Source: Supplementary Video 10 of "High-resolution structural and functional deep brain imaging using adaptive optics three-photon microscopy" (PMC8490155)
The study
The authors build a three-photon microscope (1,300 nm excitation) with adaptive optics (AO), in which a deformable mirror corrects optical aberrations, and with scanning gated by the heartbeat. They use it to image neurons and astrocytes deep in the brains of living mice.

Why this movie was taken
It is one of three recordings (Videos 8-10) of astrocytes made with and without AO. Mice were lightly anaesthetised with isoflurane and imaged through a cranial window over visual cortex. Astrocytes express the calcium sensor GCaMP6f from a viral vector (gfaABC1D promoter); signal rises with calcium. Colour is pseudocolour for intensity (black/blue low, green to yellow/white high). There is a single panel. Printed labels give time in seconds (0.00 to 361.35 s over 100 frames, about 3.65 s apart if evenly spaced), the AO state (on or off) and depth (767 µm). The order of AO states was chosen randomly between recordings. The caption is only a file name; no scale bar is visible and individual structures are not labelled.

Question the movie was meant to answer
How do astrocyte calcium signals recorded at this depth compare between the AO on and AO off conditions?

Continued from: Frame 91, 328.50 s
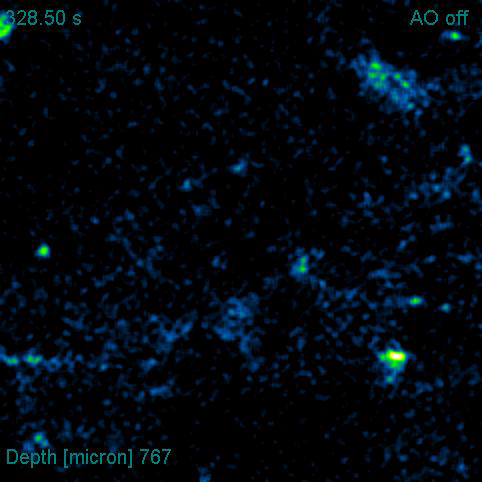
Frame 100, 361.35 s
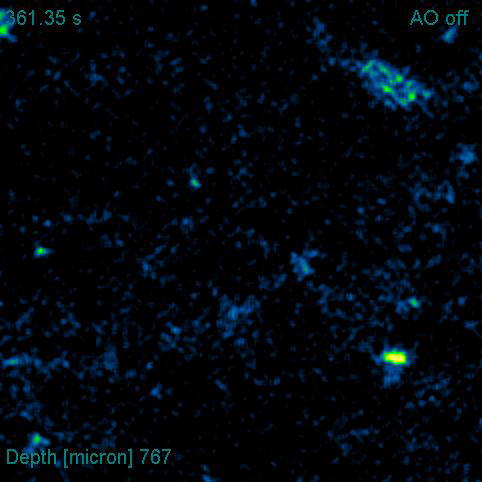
The astrocyte below centre and the lower-left process again show calcium activity in an order that fits movement along one arbor. At 335.8 s GCaMP6f is brightest at the far end of the process. By 339.45 s its strongest focus lies nearer the cell and the left-hand branch fills slightly, and by 343.1 s the process has faded while the body brightens. Regenerative IP3-receptor release, relayed by calcium or IP3, could explain this order. However, the body and the branch to the cluster had already given a small response together at 332.15 s, so the later body rise may also be a repeat of the cell's own activity. The body dims by 350.4 s, then recovers with that branch by 357.7 s after only weak process activity.

At 343.1 s a thin line also extends past the cluster to the next compact spot, supporting the cluster as a branch point.

The upper-right astrocyte stays near its modest level, its upper-left branch again traceable.

Uncorrected imaging therefore still catches larger events, but fine-arbor signalling is mostly lost in background. With one switch and spontaneous activity, the two periods cannot show whether calcium activity itself changed.

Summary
Astrocytes in deep visual cortex signal through calcium, probably released from the endoplasmic reticulum by IP3 receptors and cleared by pumps; GCaMP6f reports the balance. Three sites responded within about 7 s at 29-36 s, the upper-right astrocyte most strongly; it recovered by about 51 s. It fired again from 69-73 s and surged at 94.9 s into a cell-wide response that saturated by 102 s and then declined slowly until 182.5 s. From about 70-84 s, faint signal between the cells also roughly doubled and stayed high, while compact spots did not brighten. The astrocyte below centre gave shorter, often polarised responses, peaking near 87.6, 98.6, 120, 153 and 171.5 s. The lower-left process, probably part of its arbor, and the fine arbor left of centre activated repeatedly. A common drive with local timing fits best.

At 186.15 s correction was switched off and signal fell almost everywhere, including in compact spots that had stayed bright. The astrocyte below centre still produced transients near 201, 237, 296 and 343 s, so signalling continued; the upper-right cell's true calcium level became uncertain.

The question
The movie answers this partly. With correction on, calcium signals were brighter and resolved into rims, branches and fine-process foci (80.3, 131.4, 182.5 s). With it off, larger responses in the body and main branches remained detectable (200.75, 295.65, 343.1 s), but most fine-arbor signal sank into background. The clearest evidence is the drop between 182.5 and 186.15 s. Compact spots fell to roughly a third to two-thirds of their displayed level and the haze of fine processes to about a fifth; display level is not linear with fluorescence. The companion recordings (Videos 8 and 9) ran in the opposite order, and bodies and fine processes brightened after correction came on, so the effect is not just decline with time. In Video 8, however, a calcium rise had already begun before the switch, which shows how physiology and optics can coincide. Event rate, size and duration cannot be compared fairly here: there was one switch, it fell during the upper-right cell's decline, activity was spontaneous, and the sampled depth may have changed.

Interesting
1. The upper-right astrocyte sustained an approximately 80 s response while the astrocyte below centre fired briefly, within a lasting rise of faint signal across much of the field. Prolonged IP3 production or calcium entry could explain the long response, and a neuromodulator such as noradrenaline the wider rise. I am confident of the contrast and the rise, not the causes; saturation hides the peak. IP3R2 knockout, removing extracellular calcium in slices, a noradrenaline sensor and unsaturated imaging would test them.

2. The lower-left process tended to lead the body below centre. With correction on, the body's signal followed by about 7 s (correlation about 0.6, or 0.46 without the 164 s event), and the strand between them lit with the process at 164.25 s. In other work, astrocyte signals travel from processes to soma when enough of the arbor is active (PMC11649242) or arousal is high (PMC11089000). Confidence in the order is moderate, in relay low: the body was already active before the 164 s event, the 296 s response began on the cluster side, and the lag was not above chance with correction off. Faster volumetric imaging, sparse membrane labelling and local IP3 uncaging would test it.

3. The arbor left of centre rekindled near one site (29.2, 65.7, 102.2, 124.1, 142.35, 167.9 s), beside a dark profile. This could be a favoured release site or perivascular microdomain. Confidence in recurrence is moderate, in a vascular link low. A vessel dye, an endfoot marker and diameter measurements would help, with a calcium-insensitive reporter to exclude fixed geometry and focal drift.

